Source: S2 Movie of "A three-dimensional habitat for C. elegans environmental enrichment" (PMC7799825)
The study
The authors slice apple tissue about 3 mm thick, remove its cells with detergent, sterilize it and seed it with E. coli OP50-GFP. The porous cellulose scaffold that remains is laid on an agar plate and used to rear C. elegans over many generations, for comparison with worms kept on ordinary flat agar plates.

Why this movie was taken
It is part of a first look at the behaviour of dauers, the thin, developmentally arrested larval stage, on the scaffold. Animals are wild-type N2 kept at 20°C on inhabited plates; plates were scored at 21 days, but the age in this clip is not stated. The view is a single greyscale panel, with no fluorescent marker described for it. The scaffold is opaque, so animals deep inside it cannot be seen, and its uneven surface lies at several heights, so only part is in focus at a time. The dark round spots are not identified in the paper. Frame interval, playback speed and scale are not given.

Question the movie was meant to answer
How do dauers hold and move their bodies at the surface of the scaffold, and do individuals differ?

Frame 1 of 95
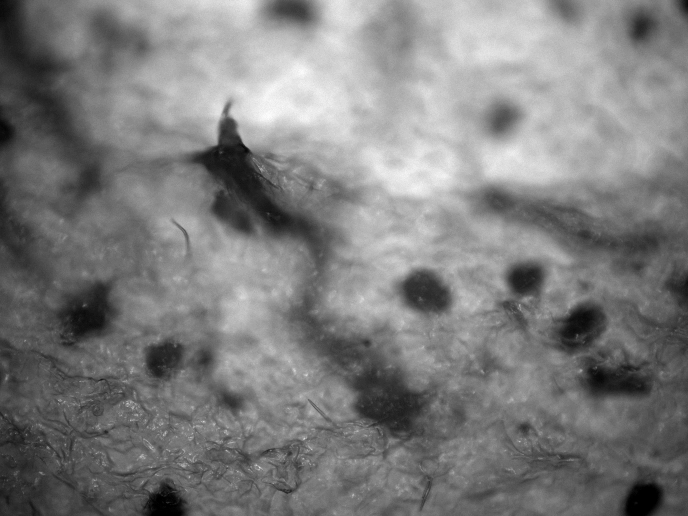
Dauers are the dispersal form of C. elegans, and this movie asks what they do with a surface that has relief. Other work shows that crowding pheromone, scarce food and heat lower insulin and TGF-beta signalling and divert larvae into this arrested stage, with a thin, radially shrunken body, a resistant cuticle and a sealed mouth, living on stored fat. Dauers alternate long quiescence with quick movement, and on rough substrates they can nictate: they climb a projection, lift the body on the tail and wave, a behaviour requiring the IL2 sensory neurons that in nature helps them board passing animals. Smooth agar offers few such footholds, whereas decellularized apple leaves a cellulose relief of ridges, fibres and pits.

Here the scaffold rises into a dark peak tipped by a slender upright projection, which could be a raised dauer, several together, or just a cellulose fibre. Below it, a thin, gently curved body lies apart from the fibre mat and is a good dauer candidate; two straighter slivers nearer the foreground are less certain, since wall fragments look similar. The round dark spots may be pores or pits. One frame cannot separate a still animal from a fibre; self-generated bending will be the test.

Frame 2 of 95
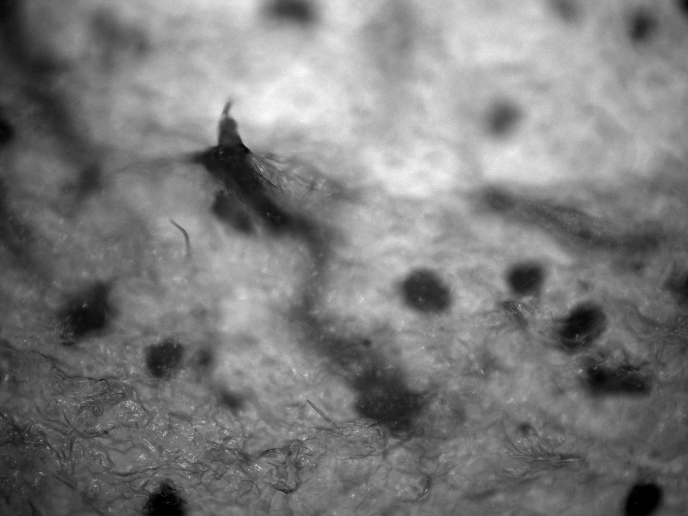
One dauer is awake and moving. The sliver lying nearest the foreground, straight in the last frame, has curved into a shallow hook at almost the same spot, the self-generated bending that a loose wall fragment would not be expected to show. That settles one of the two uncertain slivers as an animal. Such a bend comes from body-wall muscle shortening along one side, dorsal or ventral, while motor circuits relax the other, with the pressurized body and stiff cuticle resisting. With so little displacement, it is probably a posture change or the start of a crawl; one step cannot say which.

The curved body below the peak holds its earlier shape, as a quiescent dauer or an inert fibre would. The other sliver stays straight but has tilted by a few degrees about its base while the fibres around it did not shift, a faint hint that it too may be alive. The upright projection is unmoved, so nothing yet supports nictation there. A small tight curl among the fibres on the far side of the foreground mat is clearer now and could be a coiled larva, but remains unproven.

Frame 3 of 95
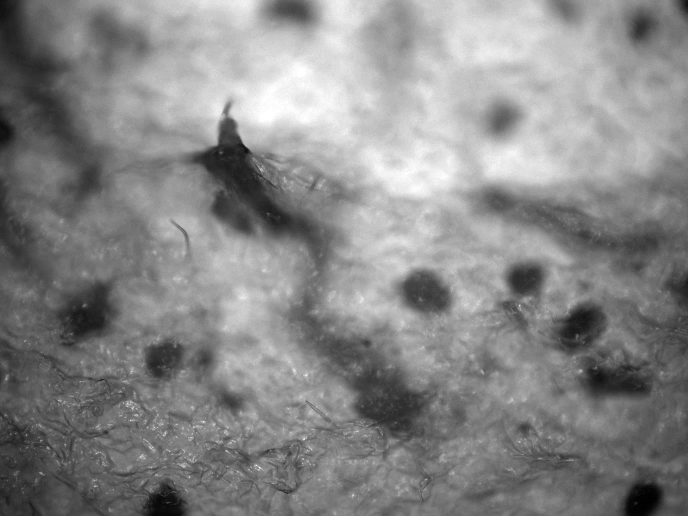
The awake dauer in the foreground keeps reshaping itself without travelling. Its shallow hook has become a shorter, narrow, partly looped outline on the same spot, so its muscles have driven a much deeper bend, or part of the body has tilted up out of the focal plane. Repeated posture change with so little displacement fits reorienting or probing the fibres better than a steady crawl, which would have carried the body forward. A raised front end would be a first hint of nictation, but one tilted view cannot show that.

A second animal is probably active on the flank of the peak. A short sliver there, only a faint mark before, is now longer and sharper while the fibres beside it keep the same focus, suggesting that it moved rather than the focus.

The curved body below the peak and the tip itself hold still. The other straight sliver does not bend, but its free end has dipped by about six degrees since the first frame, so it may be a slowly tilting dauer. If so, neighbours on one scaffold differ in arousal.

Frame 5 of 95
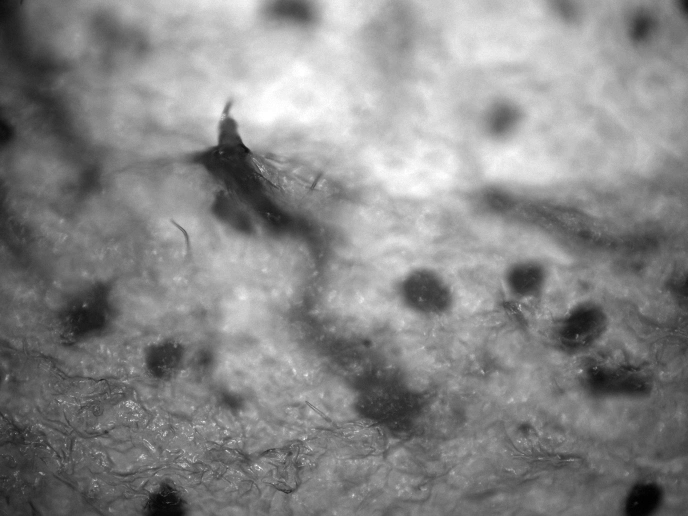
The foreground dauer is probably lifting its body off the fibres. Its looped outline shrinks to a short slanted mark and then to a faint smudge while the fibres around it stay sharp, so the animal moved, not the focus. The mark blurs as it fades instead of being cut off by a fibre edge, which favours a body rising out of the focal plane; slipping down between fibres, easy for a thin dauer, would also hide it.

The sliver on the peak's flank strengthens its case as a second animal: it now stands out longer and straighter from the fibres. That fits a body extending away from the substrate, as in nictation, but waving with a fixed base has yet to be seen. A faint slender projection also appears at the fibre tuft beside one of the dark spots, possibly a third animal emerging.

The curved body, the remaining straight sliver and the peak's tip stay still, so activity remains confined to a few individuals.

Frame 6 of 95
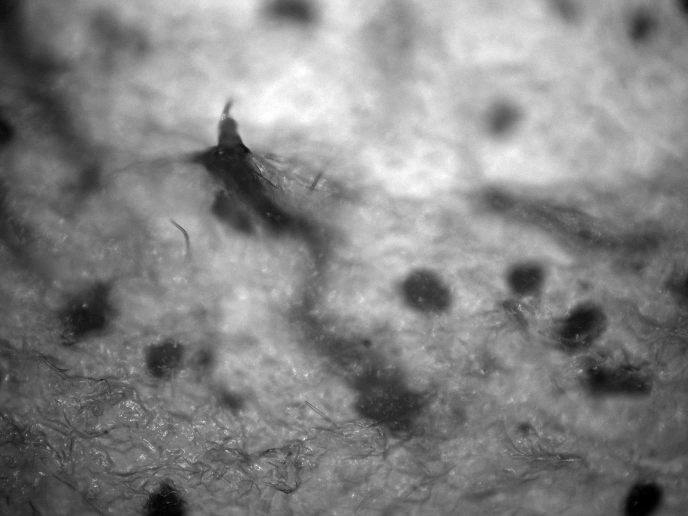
A new dauer is probably emerging on the ridge at the far edge of the foreground mat: a short, upcurved dark body now projects from the ridge line, where only the fibre ran one frame earlier, while the surrounding fibres keep their focus.

The possible animal at the fibre tuft beside the dark spot has probably pulled back or swung out of the focal plane. Its faint slender projection is gone while the tuft and neighbouring spots keep their focus. A fixed cellulose fibre should have stayed, which modestly favours a dauer lifting and lowering part of its body, but the outline was too faint to establish a waving cycle.

The sliver on the peak's flank keeps the same angle and length. If it is a dauer, it is holding a straight posture rather than waving; nictating dauers are known to pause between bouts, so this pause neither supports nor excludes nictation. The curved body and the peak's tip stay still, and the foreground dauer has not reappeared in focus.

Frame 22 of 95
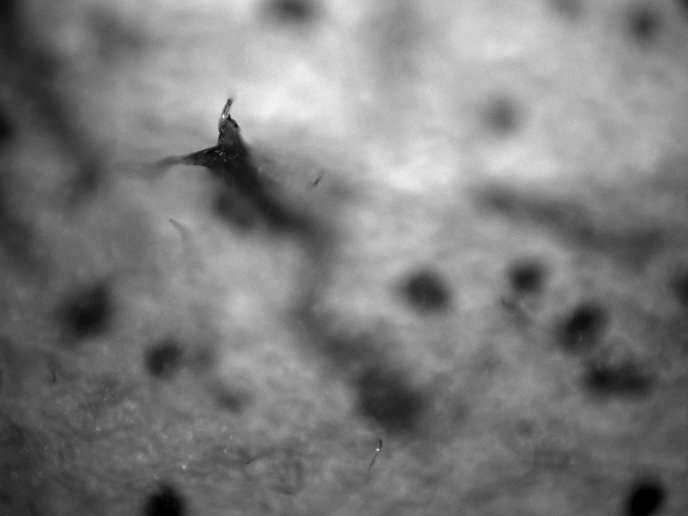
Several dauers are now probably nictating, and they bend actively as they wave. The focus has moved higher, blurring the fibre mat, so the slender bodies still sharp stand above it. The one on the peak's flank arches sideways at frame 8, hooks back over its foothold at frame 12, extends as a long rod at frames 13 and 20, and foreshortens in between, always from nearly the same base. The one on the far ridge of the mat curls, stretches almost flat, rears up at frame 14, then swings toward the foreground from about frame 19. By the tuft, a slender body rises at frame 13 and sways from frame 18. This is probably alternating body-wall muscle contraction, with the tail anchored on fibres.

The foreground dauer probably rejoins the view at frame 7 and also travels: its raised body appears nearer the dark patch by frames 14 to 17, more than a visible body length away. The other straight sliver rocks back and forth about its base at frames 7 to 12, so it is likely a dauer too. A small dark body creeps along the peak's shoulder and juts out briefly at frame 21, perhaps another. The curved body dips only slightly, and the peak's tip stays fixed, so individuals clearly differ.

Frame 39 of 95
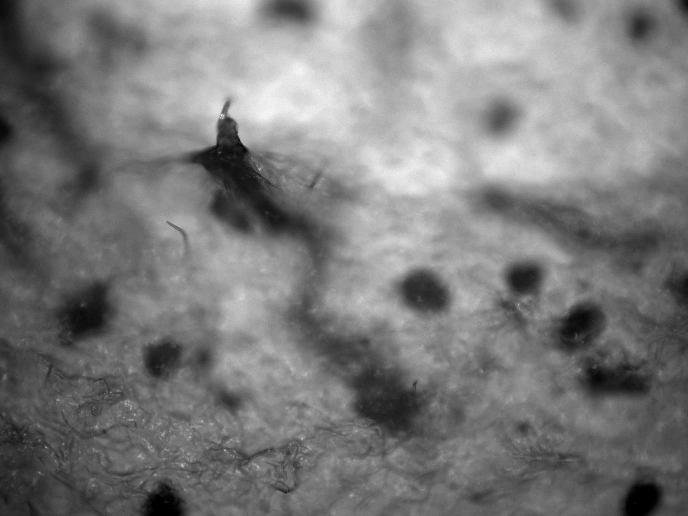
The dauer on the peak's flank is still swinging from the same foothold, so its nictation-like behaviour is sustained rather than a brief startle. It holds a lean through frame 27, shortens to a stub, stands upright at frame 29, extends into a long rod at frame 30, then foreshortens and extends again; slow focus change cannot explain those reversals. Probably its tail stays anchored while body-wall muscles tilt the raised body; in other work IL2 sensory neurons regulate nictation (PMC8607169). The dauer on the mat's far ridge keeps bending and tilting just as often, and the one by the tuft raises a straight body at frames 25 and 26 and drops it by frame 27.

In the foreground one long body sweeps through a wide bend at frames 24 and 25, and two separate bodies show together at frames 27 and 28, so at least two dauers share that spot. By frame 38 only a small dark end remains in focus there.

The curved body below the peak lowers its free end abruptly between frames 23 and 24 and later partly recovers, at little change of focus, so it is probably a slow-moving dauer. The peak's unbending tip is increasingly likely to be scaffold.

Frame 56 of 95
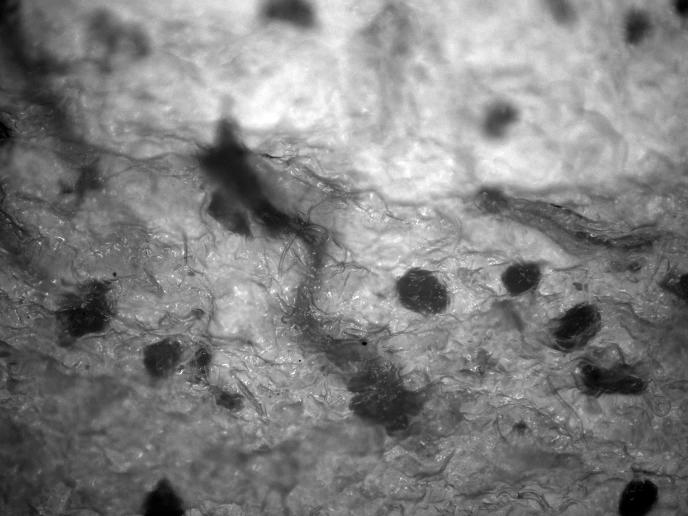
Dauers are also active down on the cellulose surface, which the falling focus now reveals. Near the foreground one lies in an S-shape along the fibres and turns its front into a hook by frame 51. A second, lying along a wall fold, extends past it and lifts its free end into a curve from frame 48, higher by frame 54. Both change shape while the fibres stay fixed, so they are crawling or probing, probably with dorsal and ventral muscle waves pushing against the wrinkled walls. A third stands before the large dark patch as a blurred upright body, its foot along the fibres.

The flank dauer's waving part is now above the focus, but a thin, straight lower part lies sharp and unmoving against the flank at the same foothold. This supports an anchored tail; whether the raised part still waves cannot be judged.

The mesh of ridges, folds and free ends probably gives a tail more footholds than smooth agar. The round dark spots have firm rims with fibres across them, which fits bridged pits or darker surface patches. The curved body shows only its lower part, fading upward, so it slopes up from a base in the scaffold: a raised dauer holding its pose.

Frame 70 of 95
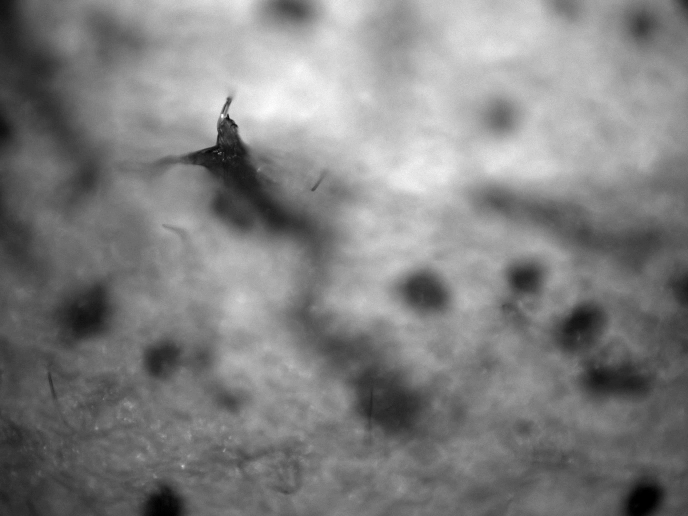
The dauer on the peak's flank is still raised and active, so losing its waving part earlier was a matter of focus. Its lower part stays put on the flank while focus is low; as focus rises, the body swings across to the foreground side at frame 66, shortens to a faint mark, then leans away from the peak and holds that slant from frame 68. The reversal is too abrupt for focus drift. A swing followed by a hold fits nictation, probably with body-wall muscles first tilting the body and then stiffening it while the tail grips the cellulose.

On the surface, the S-shaped dauer has coiled into a ring by frames 61 to 64, and its neighbour lowers its lifted end and straightens. The dauer before the dark patch stands as a long upright body on a foot laid along the fibres, and a second body shows beside it at frame 66.

The curved body below the peak has leaned over: its free end lies much flatter at frame 65 than in the first frames, at similar focus, and stays so. That change of bend makes it a living, raised dauer that moves slowly, not a fibre. The dauer on the far ridge tilts only slightly, and the peak's glossy tip stays rigid, so activity remains uneven.

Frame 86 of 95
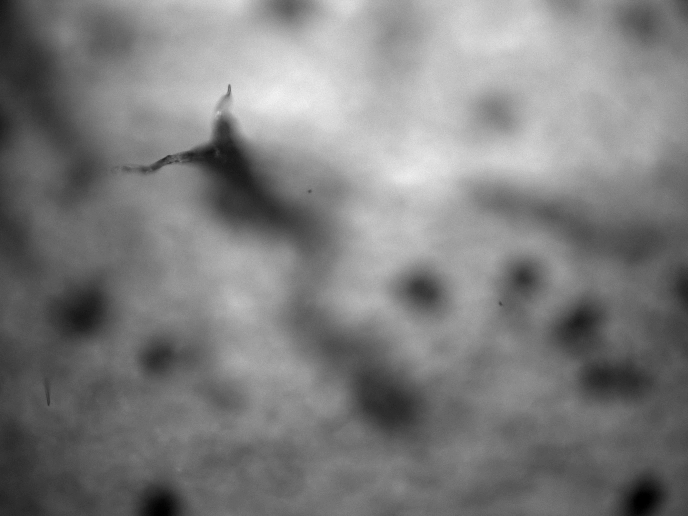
The dauer on the peak's flank is now nictating convincingly, waving its raised body in three dimensions around one foothold. It holds a lean with small changes through frame 80, extends as a long rod, arches over, draws into a tiny hook, points back across the flank, and finally becomes a sharp dot, probably its upper end seen end-on. Body muscles bend C. elegans mainly dorsoventrally, so this wide range of directions probably adds twisting at the tail and finer head-neck control. Other work describes circular movement of the raised anterior, which should improve the chance of touching a carrier (PMC8607169).

The slender body at the fibre tuft is a dauer too: it rises as a short rod at frame 73, bends in a clear curve at frame 75, shrinks, and stands as a sharp dot by frame 86. The one on the mat's far ridge tilts from one side to the other at frames 72 to 78 and then holds nearly upright. Before the dark patch, the tall dauer leans across a second body at frame 71 and both leave focus.

The curved body swings its free end nearly upright at frames 73 and 74 and drops it again by frame 75, its quickest movement so far, before rising focus hides it.

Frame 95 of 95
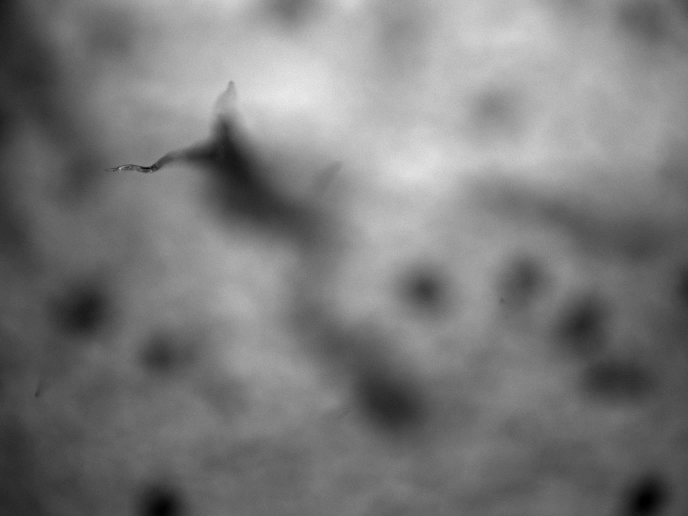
Two dauers are clearly nictating, each from its own foothold, while a neighbour holds still. The one on the peak's flank leans out as a rod, extends, returns to a dot at frame 92 and extends again, although the focus hardly changes. Such alternation fits repeated rounds of muscle-driven tilting about an anchored tail, rather than one startle or an escape crawl.

The dauer on the mat's far ridge ends its upright hold: it leans at frame 88, folds over to the other side by frame 89, and then shifts tilt as a short slanted mark with a sharp upper end. It has therefore paused and resumed waving from the same foothold.

The dauer by the dark spots stays a small dot, upright and still through this stretch after bending visibly a few frames earlier, so pausing and waving alternate within one animal. The movie therefore supports sustained raised waving and unequal activity; differing arousal or sensory input may explain this, but the neural cause remains untested here.

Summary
Dauers are arrested dispersal larvae that can lie quiescent or stand on rough footholds and wave. Other work shows that IL2 neurons regulate this nictation (PMC8607169); body-wall muscle probably drives the swings here while the tail grips cellulose. The peak-flank dauer stands out by frame 5, then arches, hooks, extends and foreshortens from one foothold to the end; while focus is low (about frames 43 to 64) its lower part is still seen there, unmoving. A dauer on the far ridge of the foreground mat emerges at frame 6, waves widely to frame 34, holds nearly upright around frames 80 to 87, then folds over and waves again. A third, at the fibre tuft by the dark spots, rises and sways at frames 13 to 26 and 73 to 75, and ends as a still dot. In the foreground one dauer bends in place (frames 1 to 3), lifts off and probably travels toward the dark patch by frame 17; two bodies show there at frames 27 and 28. With focus low, two dauers bend on the surface, one coiling into a ring by frames 61 to 64, while a third stands upright before the patch. The curved body below the peak slowly flattens its bend, then swings nearly upright at frames 73 and 74. Real durations are unknown.

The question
Largely answered for posture, only partly for differences in rate. Some dauers hold the body off the scaffold and arch, swing or foreshorten it about a fixed base, as in nictation (flank, ridge and tuft animals). Others bend or coil on the surface, and at least one probably changes place. Individuals differ: the flank and ridge animals wave repeatedly with pauses, the tuft animal in brief bouts, and the curved body moves little until one quick swing. The shallow, shifting focus hides bases and upper ends, and foreground animals cannot always be told apart. Without a time scale, waving rates cannot be compared, and there is no flat-agar control here.

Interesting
First, the flank, ridge and tuft dauers each keep one foothold almost throughout, although the mesh offers many. Good grip or local cues may hold them there; I am fairly sure of the fidelity, not the cause. Tracking bases on scaffolds with defined fibre spacing, with and without an odour or carbon dioxide gradient, would test this.

Second, waving and holding alternate within single animals, and the curved body goes from long holding to one quick swing. This suggests changing arousal rather than fixed active and quiescent types. In other work, activating the sleep neuron RIS stops locomotion yet sustains muscle tone and posture (PMC6736843), so RIS is a candidate for the held poses. Confidence is moderate for the alternation and low for the mechanism. Timed, fixed-focus recording with calcium imaging of IL2 and RIS would show whether holds and bouts differ in neural state.

Third, the clearest wavers stand singly on the flank or on low relief, while the tall peak's tip and its glistening side arm stay rigid; only a small body on the peak's shoulder creeps and juts out briefly at frame 21. Dauers may choose fine, graspable ends over height. Confidence is low, because few animals are visible and the tip or arm could hide still ones. Posts of varied height and width, with fluorescent dauers imaged in depth, would separate these preferences.

